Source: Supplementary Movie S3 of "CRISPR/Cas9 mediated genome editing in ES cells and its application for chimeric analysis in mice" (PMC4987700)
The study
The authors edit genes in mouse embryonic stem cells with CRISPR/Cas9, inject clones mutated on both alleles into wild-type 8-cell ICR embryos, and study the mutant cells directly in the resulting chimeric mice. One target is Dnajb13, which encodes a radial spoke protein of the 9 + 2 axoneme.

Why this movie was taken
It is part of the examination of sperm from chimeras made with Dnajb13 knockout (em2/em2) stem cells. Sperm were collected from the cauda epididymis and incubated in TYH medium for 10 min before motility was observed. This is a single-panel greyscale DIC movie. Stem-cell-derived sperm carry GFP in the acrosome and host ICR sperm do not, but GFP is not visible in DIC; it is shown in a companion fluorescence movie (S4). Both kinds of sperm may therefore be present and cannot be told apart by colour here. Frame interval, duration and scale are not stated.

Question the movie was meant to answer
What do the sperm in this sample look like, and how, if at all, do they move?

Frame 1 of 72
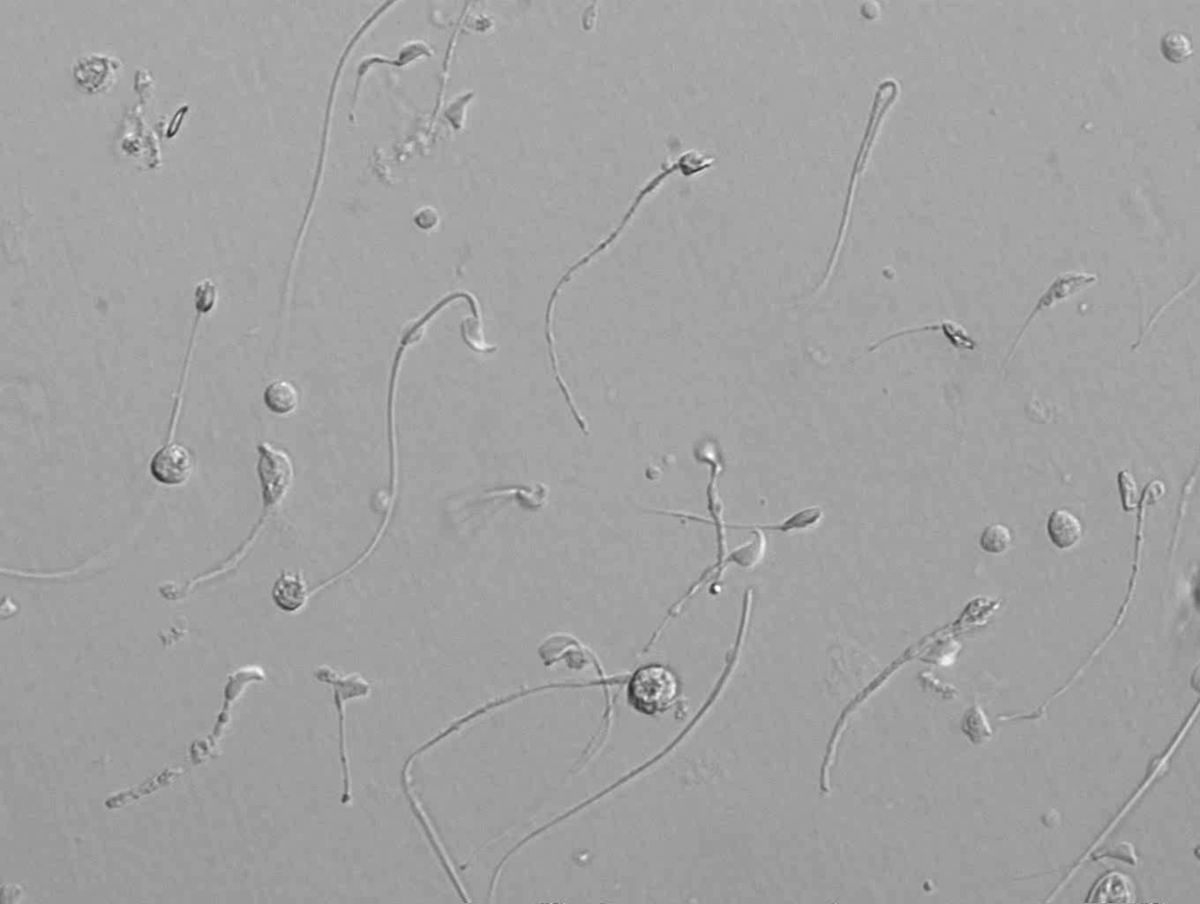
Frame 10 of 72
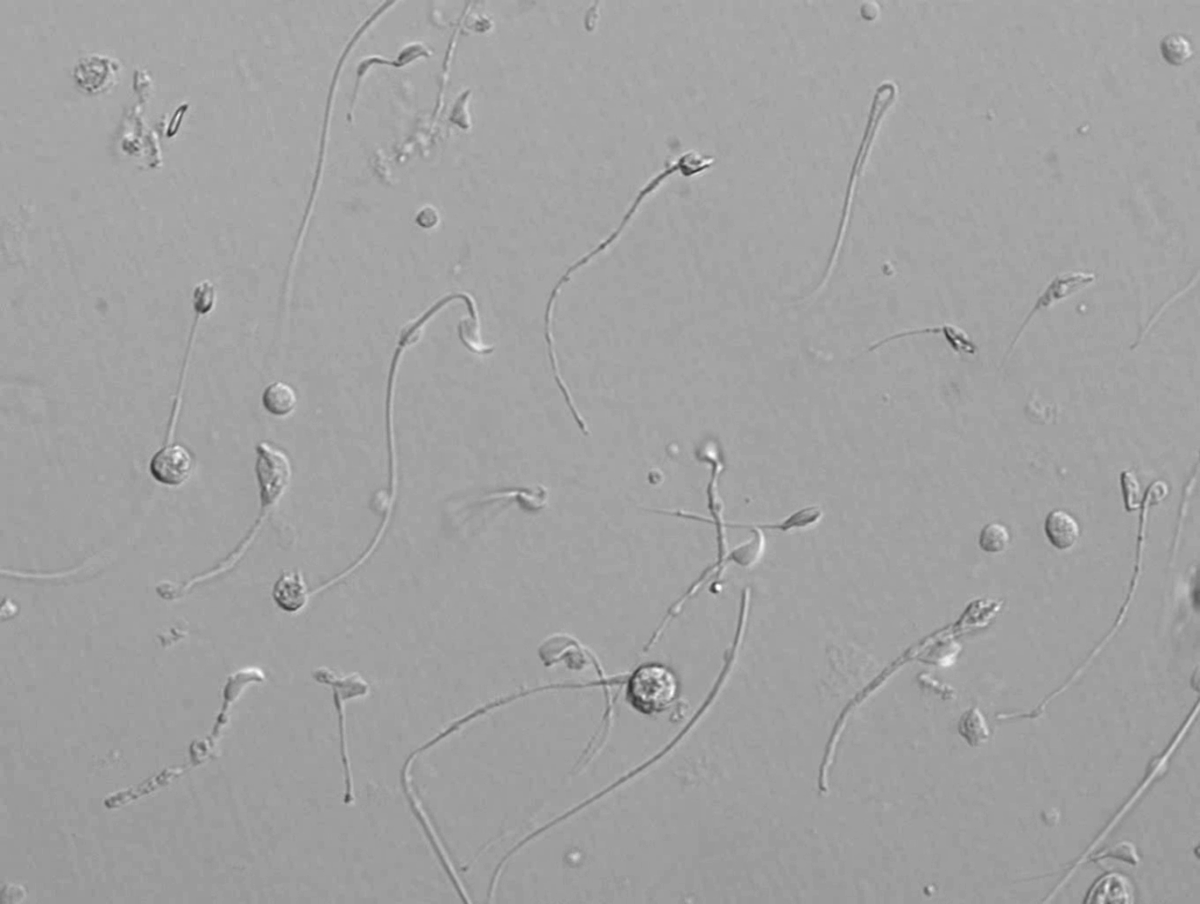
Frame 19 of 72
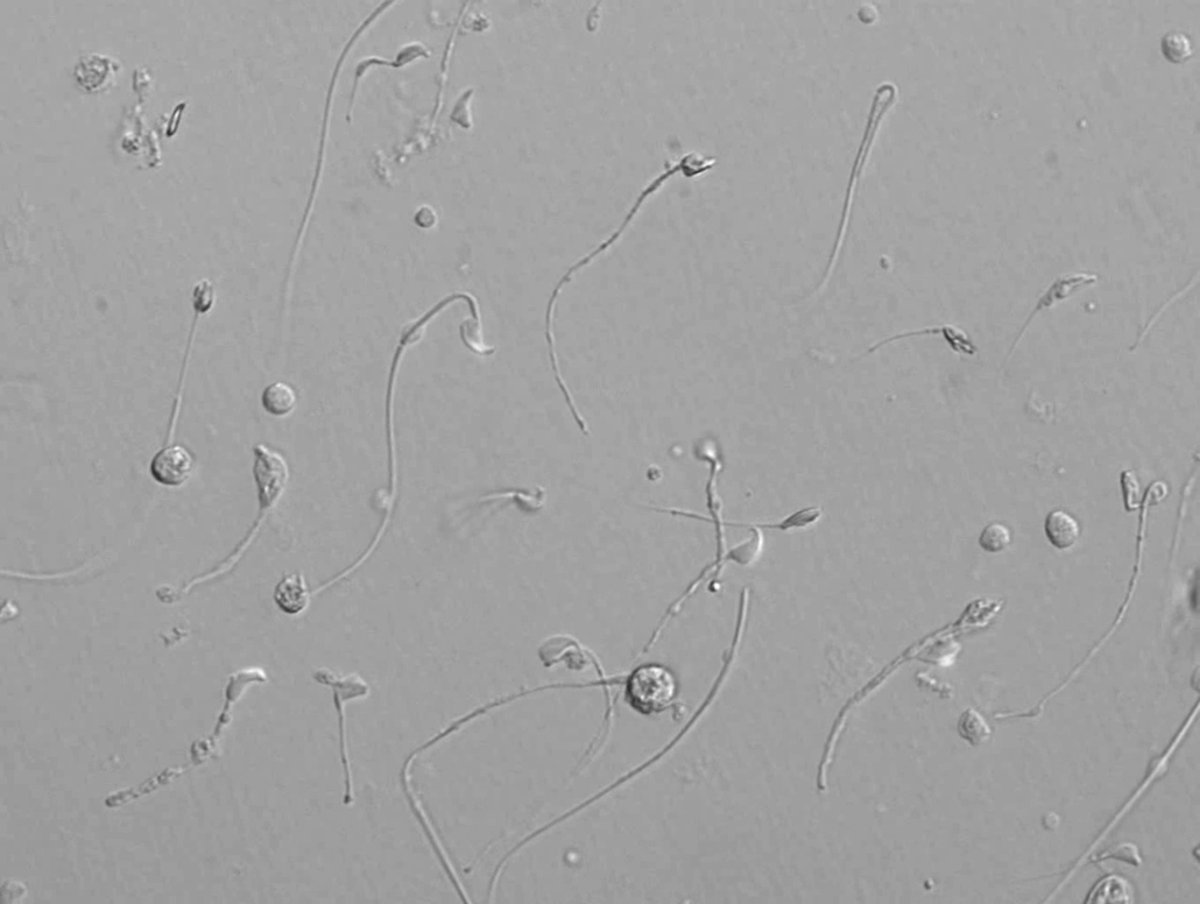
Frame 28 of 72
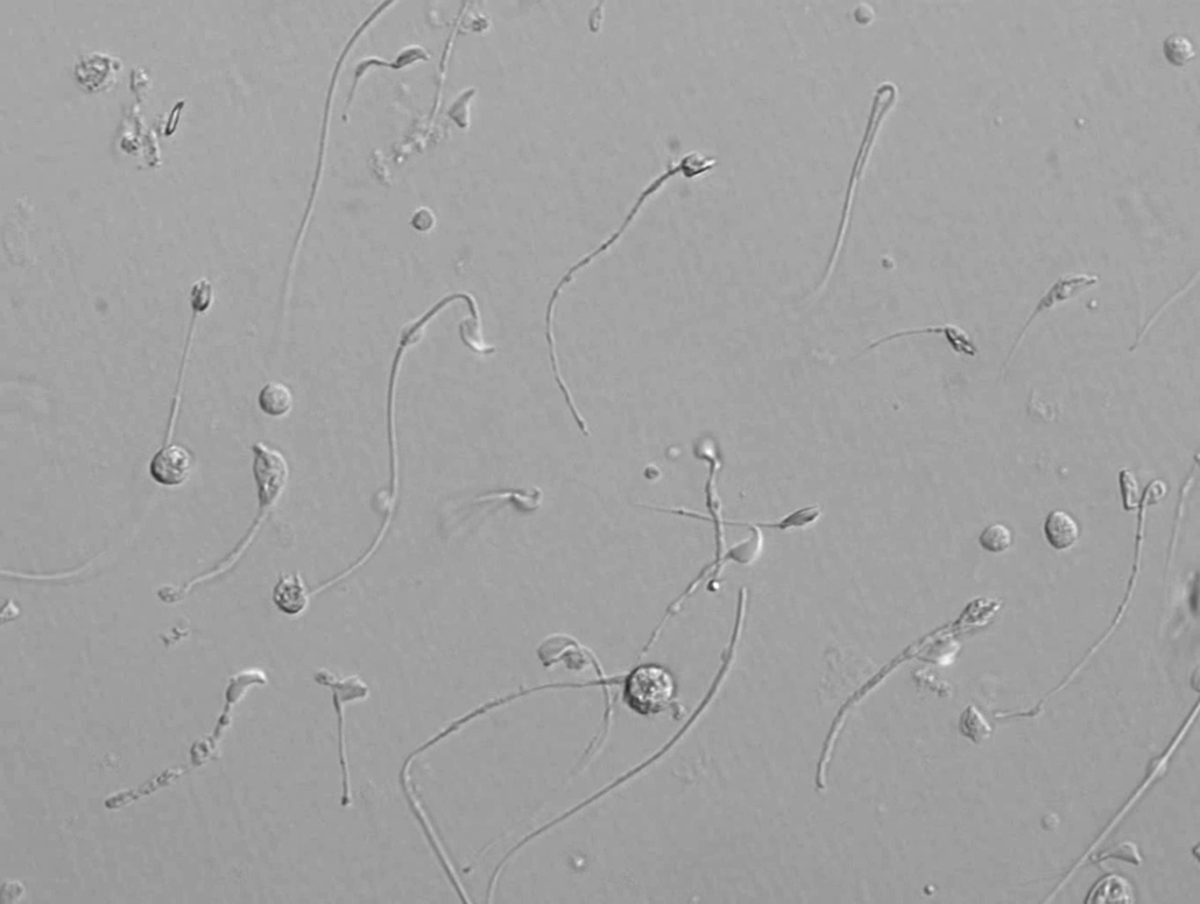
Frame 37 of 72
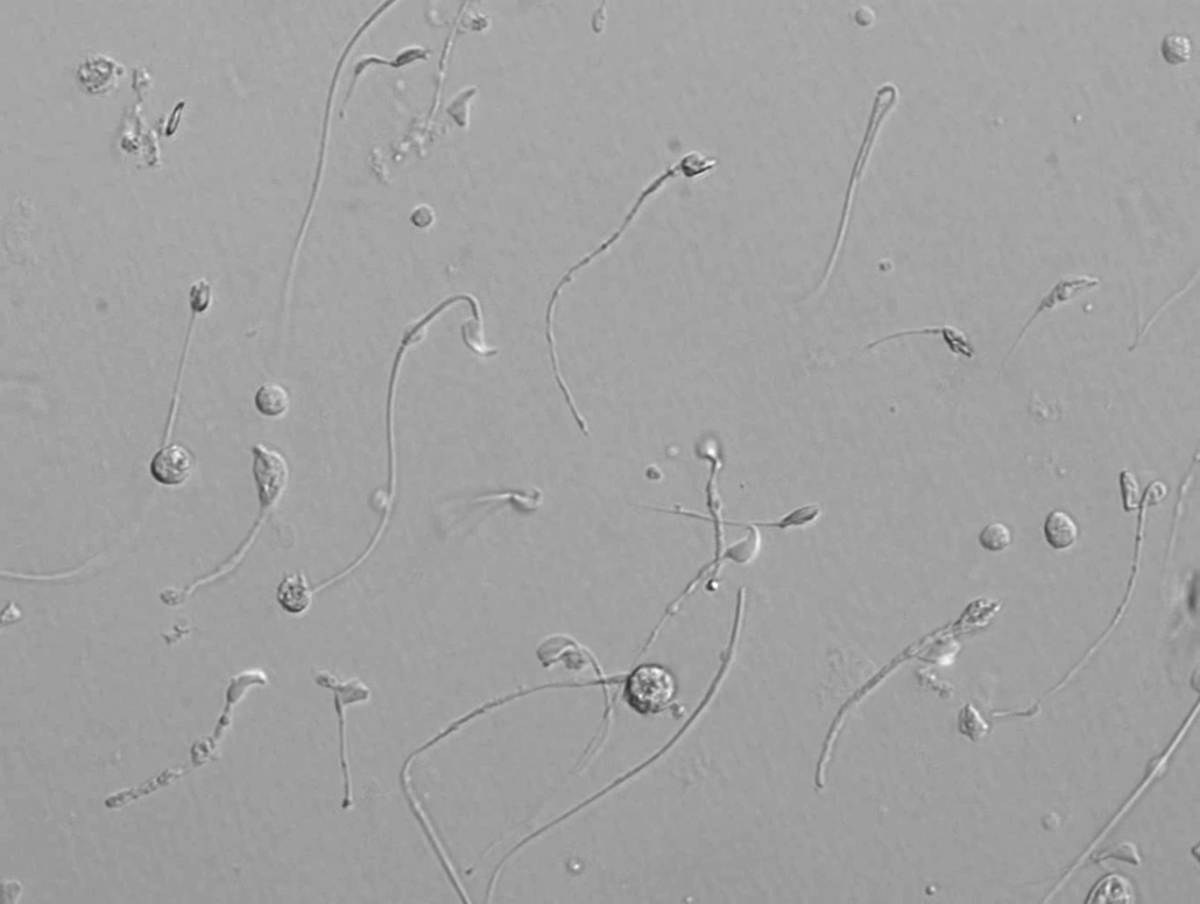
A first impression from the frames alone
Several stunted tails end near midpiece length, as if the principal piece were missing beyond the annulus. Seen: the T-headed cell has a straight stub with a dark terminal knob about two head lengths from the head, and the two beaded cells have sharp tails of roughly two and a half to three and a half head lengths, by eye. Established: the mouse midpiece is about 20 µm and the head about 8 µm, so the midpiece spans roughly two and a half head lengths; DNAJB13 gathers at the annulus in developing sperm and binds SEPT4 (PMC2670831). Inference: the short tails may share a stopping or breaking point at or near the midpiece–principal piece junction instead of being shortened at random. This would link the short-tail phenotype to the annulus as well as to the spoke. Only a few cells are measurable, and one labelled short-tailed cell may continue out of focus.

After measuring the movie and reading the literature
Short sperm tails share no clear endpoint
In sperm from a mouse part-built from mutant stem cells, 3 of 12 traced tails ended at about the length of the normal midpiece, but only 1 of those 3 carried the mutant marker and other tails ended at many lengths, so a shared stopping point is not supported.

The first reader saw three stunted sperm whose tails seemed to end where the midpiece should end, and proposed that without DNAJB13 the principal piece is missing. The tests that would settle this, staining of tail compartments and SEPT4, or many marked cells, cannot be run here. What can be measured gives it little support.

The source figure shows this field with a 25 µm bar, so lengths can be calibrated at 0.191 µm per pixel. The T-headed stub is 21.8 µm and the upright beaded cell 22.7 µm, close to a published mouse head-to-annulus distance of 22.6 µm. The third named cell, left beaded, is 32.4 µm. I added the central beaded cell, 24.3 µm. The T stub truly ends in first, middle and last frames; the upright and central ends are less certain.

Genotype weakens the idea. Mutant sperm carry acrosomal GFP. The left beaded and central cells are bright, but the two named cells with matching tails are at background. They may be damaged host sperm, or mutants without an acrosome.

So does the spread. Among 12 traced tails with a visible end, 3 lie at 20-25 µm: 1 of 6 marked and 2 of 6 unmarked. The excess is borderline for all cells (P = 0.059 against a uniform 0-65 µm spread, 0.16 against 0-35) and absent for marked cells (P = 0.38-0.60). This test would almost always find a peak made by half the cells, but rarely one made by two of 12. Against my own reading, the 3-9 µm tails in the companion field may be minimum lengths, as at least two run into swellings and may be coiled, and their pairing with GFP is loose.

Two GFP-marked sperm also run on at least 54 and 31 µm beyond a droplet lying about where the midpiece should end. That the droplet marks the annulus is inference. Tracked cells only drift.

The paper already reports tailless and short-tailed immotile mutant sperm and arrows the two marked beaded cells, without lengths or compartments; its remaining relevant supplementary figure shows brains and the deletion. The annulus link is in print too: DNAJB13 binds SEPT4 there, and a review says its axonemal and annular roles could not be separated in these chimeras. Annulus absence in Sept4 and Sept12 mutants did not impair fibrous sheath formation.

Verdict: real stubs, an already reported phenotype, and a length match best read as coincidence. A minor annulus-stop class stays possible, at about 6%.

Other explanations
1. Assembly stops at or near the annulus in some mutant cells (about 7%). For: three tails of 21.8-24.3 µm, one marked; DNAJB13 sits transiently at the annulus and binds SEPT4 (PMC2670831). Against: 5 of 6 ended marked tails lie elsewhere; two marked sperm continue past a droplet at about midpiece distance; the one marked match has an uncertain end.
2. Breakage at the midpiece-principal piece junction, regardless of genotype (about 13%). For: 2 of the 3 matching tails are unmarked; much debris and tails without visible heads. Against: ends at many other lengths; no broken partner identified.
3. Tail out of focus or hidden. Not for the T stub over the distance tested; open for the central cell, and for the upright cell at its bead.
4. Scale artefact. Unlikely: two calibrations agree within about 1%.

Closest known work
Nearest: PMC11648301 (opened at its DNAJB13 passages), an annulus review citing severe flagellar defects in sperm of Dnajb13 chimeras (ref. 33, by description this source paper) and saying axonemal and annular roles could not be told apart. Same: the annulus question for these sperm. Left as new: only the calibrated lengths, which do not support the claim.
PMC2670831 (opened): DNAJB13 colocalises and interacts with SEPT4 at the developing annulus; Sept4-null sperm often bend back at the junction. Differs: no Dnajb13 knockout, bent not truncated.
PMC10992998 (opened): Cep76 mutants have 15% shorter tails and annulus at 18.6 against 22.6 µm; notes that absence of the annulus in Sept4 and Sept12 mutants did not impair fibrous sheath formation. Supplies my length yardstick and weakens the mechanism.
PMC10437088 (opened): Ccdc189 radial-spoke knockout with coiled, curved or short flagella; same class of phenotype, different gene.
PMC8841411, PMC9977434, PMC10735225 (abstracts only): malformed flagella with loss of other axonemal genes.

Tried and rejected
Reading the T-headed stub as a marked mutant: rejected, GFP at background. Seeking a peak near 22 µm in S1/S2: none. Testing 3 of 12 against a uniform spread: borderline, and the window was chosen from the claim after the cells had been noticed, so P is flattering. Region-wise phase correlation was less dependable; template tracking used instead. S1-S2 cell pairing is loose because cells drifted by different amounts, so S1 genotypes are less certain. The thin 62.0 µm cell has a small weak GFP speck (maximum 35) at its head and a bright GFP body lies beside the 43.3 µm cell, so calling both unmarked is a judgement. Automatic segmentation was not tried. Not pursued: two GFP-marked sperm here have long tails, so the phenotype may be less uniform than the text implies; neither tail could be followed to its end.

